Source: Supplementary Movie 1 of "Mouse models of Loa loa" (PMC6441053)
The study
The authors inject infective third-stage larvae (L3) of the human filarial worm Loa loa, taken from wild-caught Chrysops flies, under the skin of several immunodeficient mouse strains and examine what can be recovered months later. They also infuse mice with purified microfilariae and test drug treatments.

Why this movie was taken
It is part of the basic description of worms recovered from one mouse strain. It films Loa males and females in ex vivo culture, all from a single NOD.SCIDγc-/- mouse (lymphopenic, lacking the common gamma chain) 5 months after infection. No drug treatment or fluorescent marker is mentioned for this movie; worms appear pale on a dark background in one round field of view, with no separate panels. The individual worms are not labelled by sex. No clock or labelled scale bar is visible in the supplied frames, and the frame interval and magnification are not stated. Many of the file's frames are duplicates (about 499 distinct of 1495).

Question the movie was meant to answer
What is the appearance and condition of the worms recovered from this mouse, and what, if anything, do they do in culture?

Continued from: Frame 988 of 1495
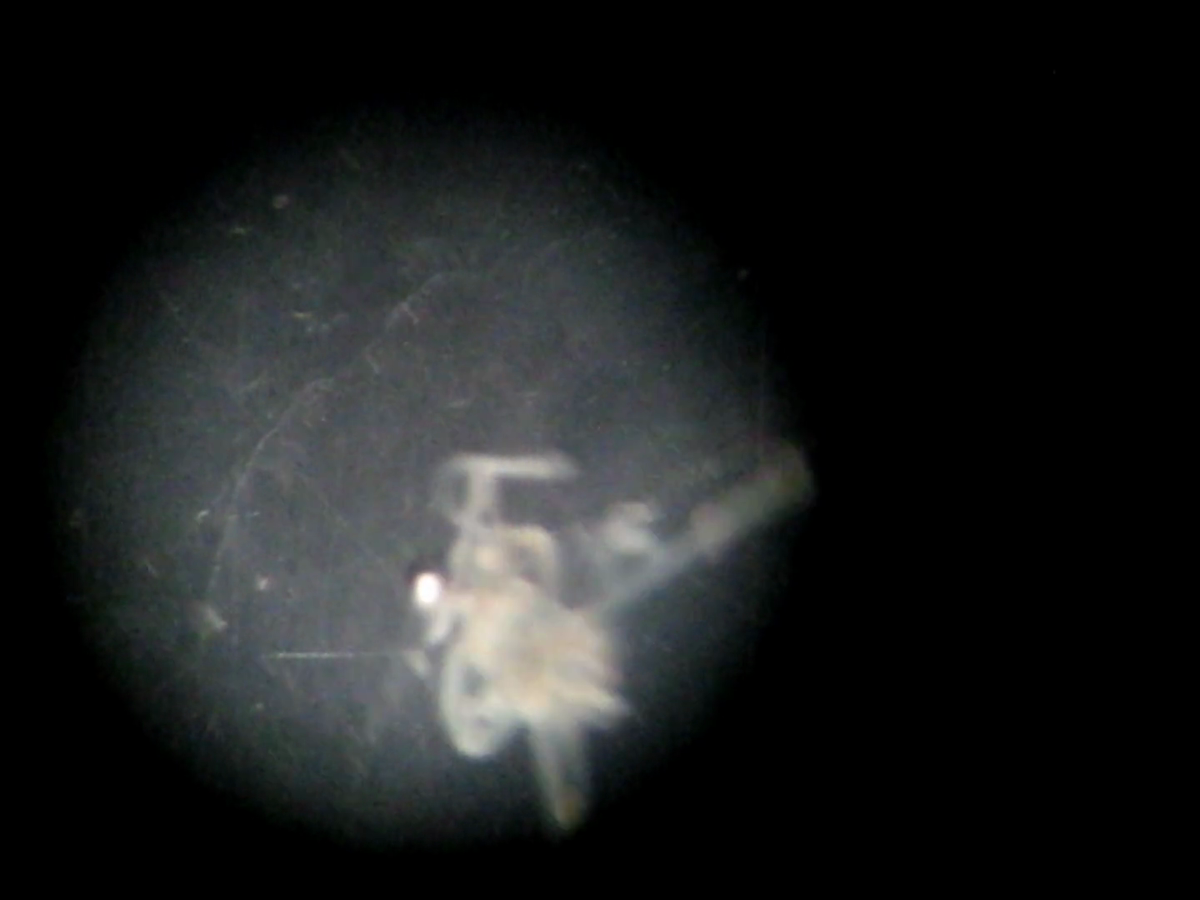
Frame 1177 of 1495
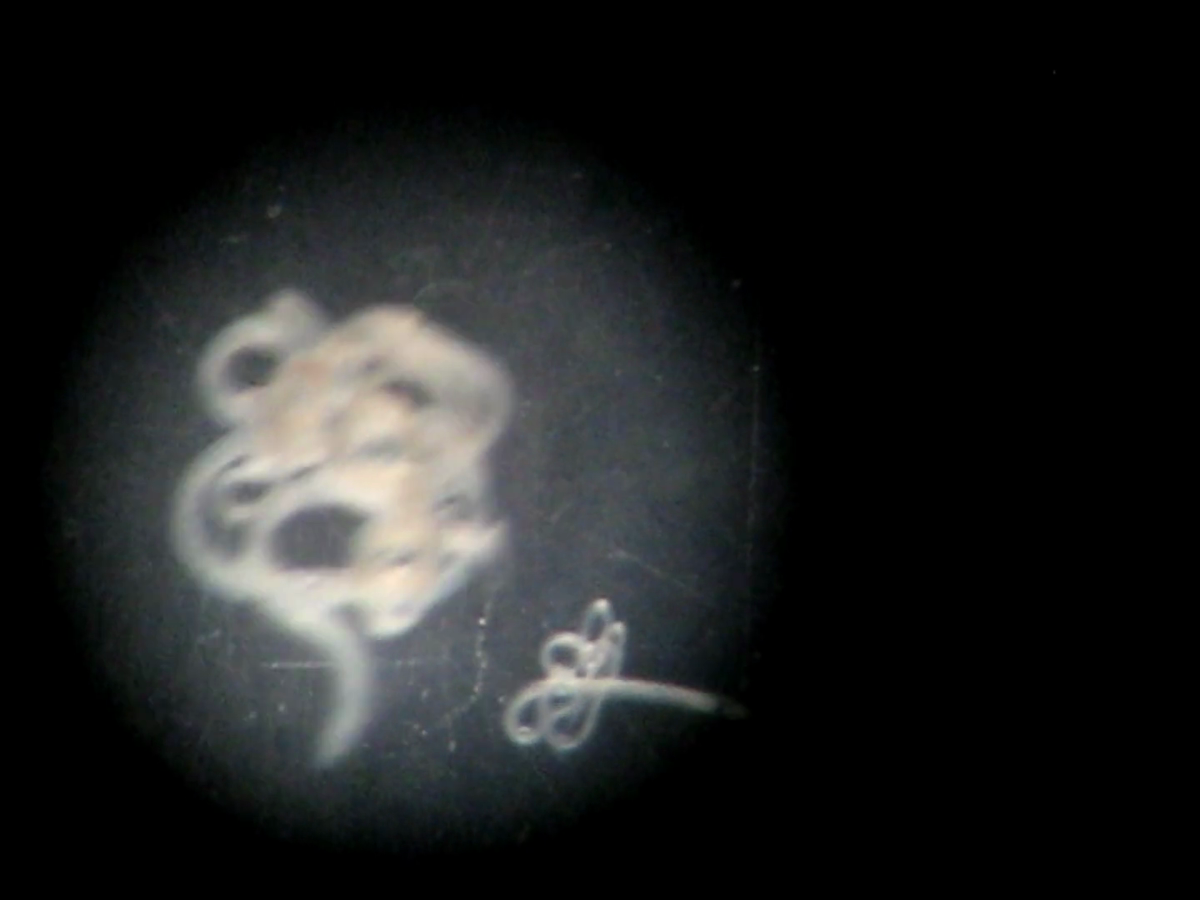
The worms keep flexing while tangles are repeatedly carried across the dish. The field nearly empties before a tangle returns. During a calmer stretch, a stout worm curls part of its body into a closed ring beside a broad loop that holds its shape, so bending again looks locally controlled. A second tangle then enters, and a long worm rooted in it spans the gap to the first before its free end sweeps away. Another free end swings around a pivot at the same tangle, first a fan-shaped blur below it and then reaching across it, so muscle rather than flow probably drives the sweep. The tangles cross the field and blur while dish scratches stay fixed, favouring flow or handling. When one slows, rounded loops and a smoothly curved free end persist, with no sign of collapse.

A pale knot now resolves into narrow, smooth loops joined to a straighter arm with a dark gap near its tip. The arm may be a short worm or body fragment with gut or reproductive tubes spilling out. The loops are only slightly narrower than the arm, however, so a tightly coiled slender worm, perhaps male, remains possible. The arm stays fairly straight as the loops rearrange, but transport could cause that change.

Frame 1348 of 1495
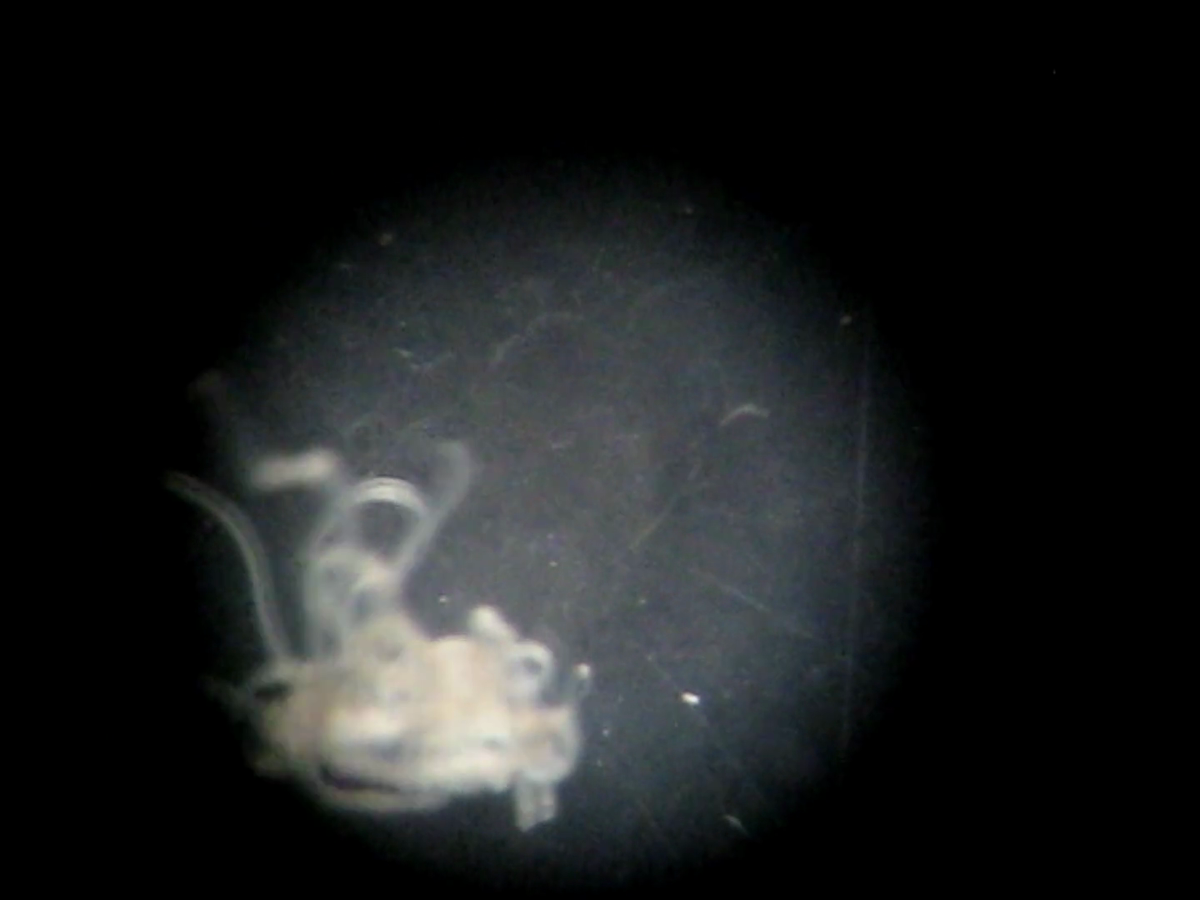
The worms remain vigorous, and one slender worm, clear of the tangle, shows how locally it can bend. A free worm folded into a hairpin with a small ring gives way to one, probably the same, stretched out with a coil near each end and a third midway. Almost straight lengths separate the coils, so muscle probably contracts strongly in short zones while adjoining stretches relax. Terminal curling fits a male filarial tail, but curls near both ends cannot settle sex.

Two tangles first appear at opposite sides of the field and come together, probably making one larger mass. It is still carried about, probably by flow or handling. After it returns, several bodies stretch sideways in parallel; later, others rise in arches and hooks, some blurred as though lifted above the dish. The mass then stays nearly in place while these arms rearrange, favouring active bending.

The pale knot comes up against the tangle and can no longer be followed. Since an apparently intact slender worm forms similarly narrow rings, the coiled-worm reading gains support over extruded organs, without excluding them.

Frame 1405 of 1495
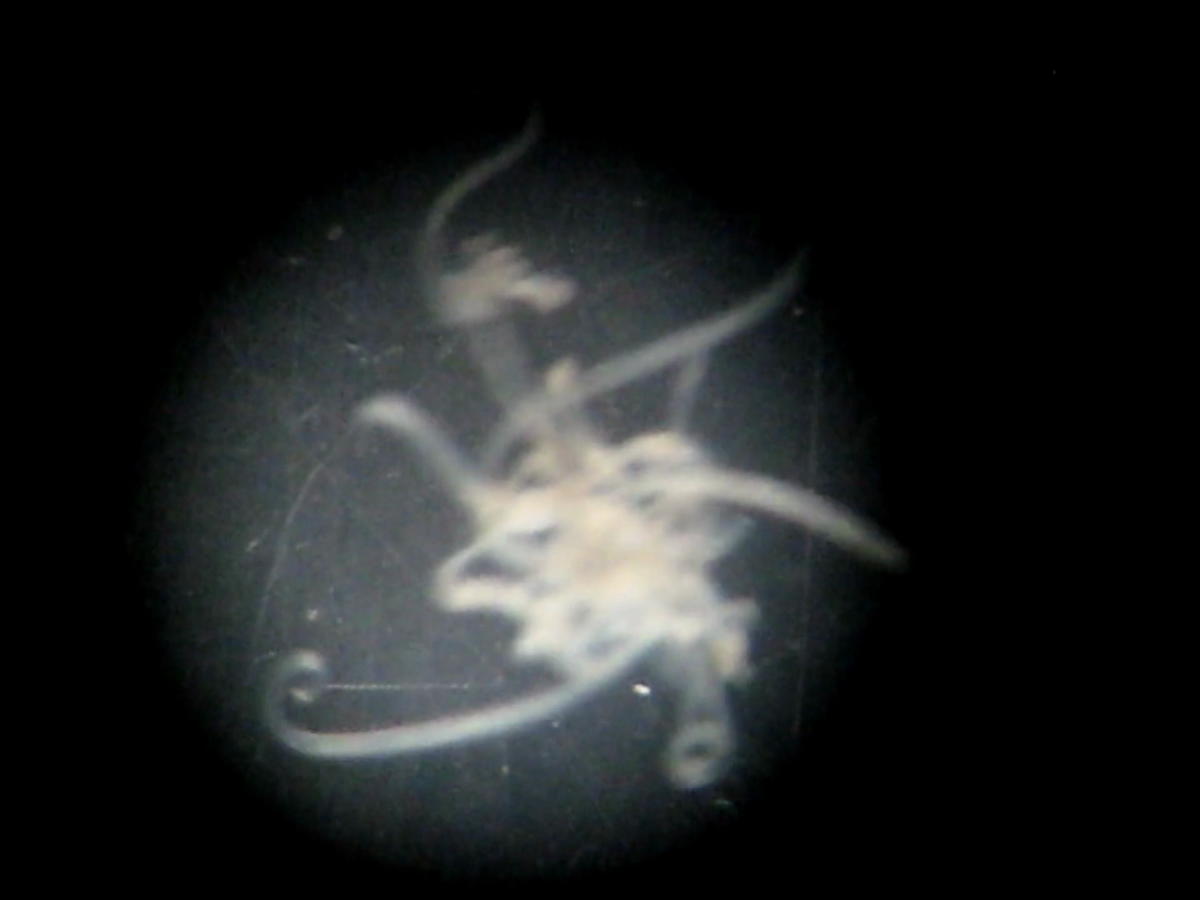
The worms are still flexing hard, and as the tangle slows they extend arms outward while their middles stay caught. A stout free end first ripples into an S-bend at the tangle's edge, so contraction probably alternates sides along that stretch. The tangle then swings back while several arms smear into broad fans. These fans spread from the tangle where distinct worm arms are seen soon afterwards, so they are probably swinging worm ends, although transport may add to the sweep.

Next, one stout arm keeps a gentle arc while another worm holds a tight terminal ring, even as the tangle shifts toward mid-field. This suggests sustained local contraction in the ring. Another long arm appears with a hooked, curled tip; such curls fit a male tail but do not prove sex.

A slender arm with a dark gap near its tip hangs beside the tangle, and its other end leads into pale, lobed material. It is therefore probably the knotted worm again, now lying against the tangle, rather than adherent host tissue. Blur still hides whether the lobes are coils of its body or extruded organs.

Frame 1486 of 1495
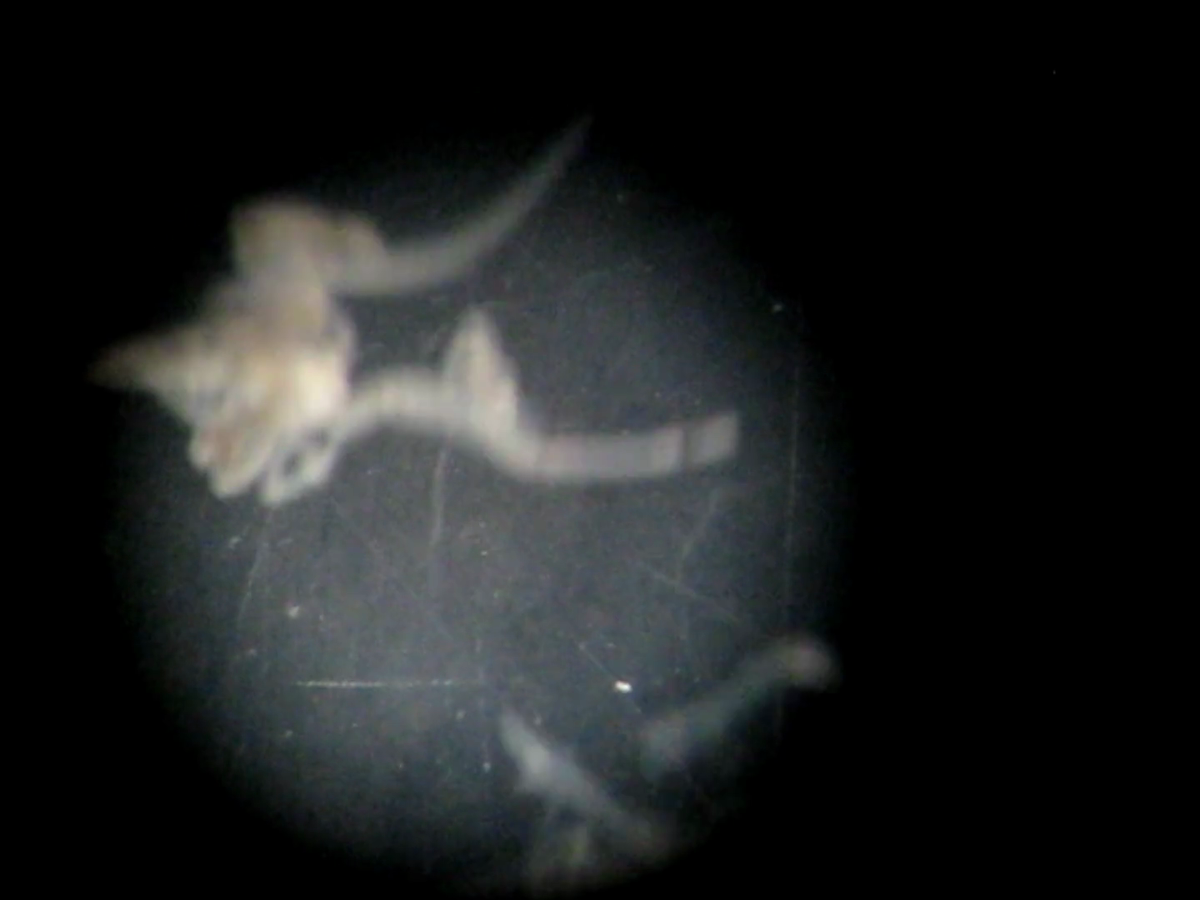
The worms stay active to the end of the film, though their last large displacements are probably mostly passive. While the tangle slows, worms that reached outward gather into rounded loops and rings, then free ends reach out again: one stout end goes from a hook to a gentle arc to a near-straight reach. Muscle is therefore probably still contracting and relaxing region by region. A second group enters, showing open rings that rearrange, before both groups shift abruptly over fixed dish scratches, favouring flow or handling.

The knotted worm leaves the first tangle's edge, and its narrow loops and slender arm then move with the second group. The arm keeps its dark gap near the tip, so the gap is a lasting feature of this body. It could mark local damage, which would fit extruded gut or reproductive tubes, or normal internal structure in a coiled worm. In the final frame this arm probably reappears, its squared end and dark bands widened by motion blur, so it need not be a stout, severed worm. Sex and fertility remain unresolved.

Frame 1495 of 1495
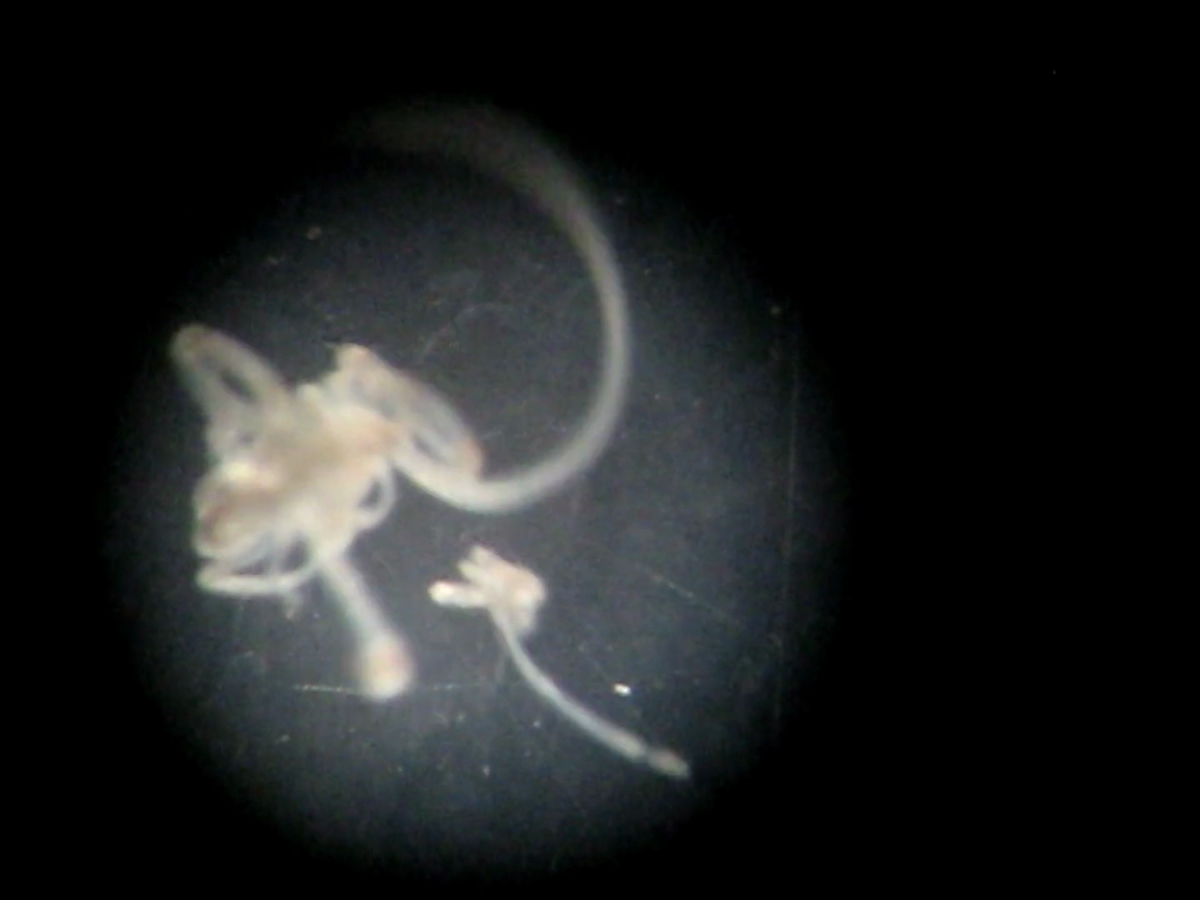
The worms end the film still contracting. As the tangle drifts and settles, a long worm reaching out of it deepens from a shallow arc into a broad hook. Its curve tightens most after the tangle has nearly stopped, so transport cannot explain it; its muscle is probably shortening along one side of a long stretch. A stout arm swings from an arch to nearly straight, then appears shorter with a rounded, blurred end, probably because it is lifting or curling toward the viewer. The tangle's smaller loops hardly change, so activity differs between bodies.

The knotted worm separates cleanly from the tangle. As its motion slows, its squared end sharpens into a slender arm with a dark gap near the tip, confirming that blur had widened it. The knot stays joined to the arm's other end, showing blunt projections, so extruded organs or a tightly coiled body both remain possible.

The movie thus shows long, vigorously motile worms, but not their sex or fertility.

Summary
Each Loa loa adult-stage worm is a pressurised tube whose longitudinal muscle bends the body. In C. elegans, cholinergic neurons excite one side while GABA neurons inhibit the other [PMC7986531]; something similar probably works here. With no clock, times are frame numbers and real speeds are unknown. The worms start as loops and coils, some caught in tan material, probably host tissue (frame 1). By 130 they flex strongly against a fixed dish. By 301–334 they thrash, each on its own schedule, and two tangles have come together, probably through pulling plus fluid flow. Around 421–450 a fluid edge sweeps past and the large tangle leaves; freed worms then hold tight coils beside straight stretches until about 799, suggesting regional control of contraction. From 988 to 1486 tangles are repeatedly carried about, meet and part, yet free arms keep bending. By 1495 one long arm has deepened into a hook after the tangle nearly stopped. The large shifts occur over fixed scratches, favouring flow or handling; if the scratches lie under the dish, the dish itself may have been slid. Activity shows no obvious decline, but differs between bodies.

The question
The movie answers partly. It clearly shows that worms recovered from this lymphopenic mouse are long, mostly smooth and turgid-looking, and vigorously motile: frames 1 and 130 establish appearance and active bending, the nearly still tangle before 988 shows bending without transport, and 1495 shows contraction to the end. What they do is coil, sweep, extend and entangle. At least one knotted worm may be damaged. The movie does not establish which worms are male or female, although body widths and curled tips fit both sexes being present, as the authors state. No mating, microfilarial release or fertility can be seen, and no count, length or survival time can be measured.

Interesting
First, a slender arm joined to a pale knot has a dark gap near its tip at frame 1, again at 1045–1132 and 1381–1393, and through to 1495. It is probably one worm, so the gap predates the filmed thrashing. It could be local damage with extruded organs, or normal anatomy in a tightly coiled worm. The authors' companion movie shows a ruptured female from the same mouse strain and age with her uterine contents outside, so extrusion does occur; but the loops here are nearly as wide as the arm, which also fits coiling. The ball that coils up around 376–412 and the knot followed from 436 to 799 are two different bodies, so evidence from one cannot be used for the other. Confidence is low; high-power microscopy, a viability dye and sectioning would decide.

Second, worms hold tight rings beside nearly straight stretches (394, 799, 1264), suggesting regional motor control. I am moderately confident in the pattern, less so in the mechanism. Time-stamped curvature tracking of single worms, with cholinergic and GABA-acting drugs, would test it.

Third, worms stay tangled around tan material (1, 334, 1045). Dim light at the field's rim exaggerates the tan, but some patches remain distinct near mid-field. It could be host tissue from a shared nest, or tangling after recovery. I am fairly sure of the tangling, not its origin. Histology of the material, imaging worms in place, and re-culturing separated worms in single-sex and mixed groups would distinguish these.

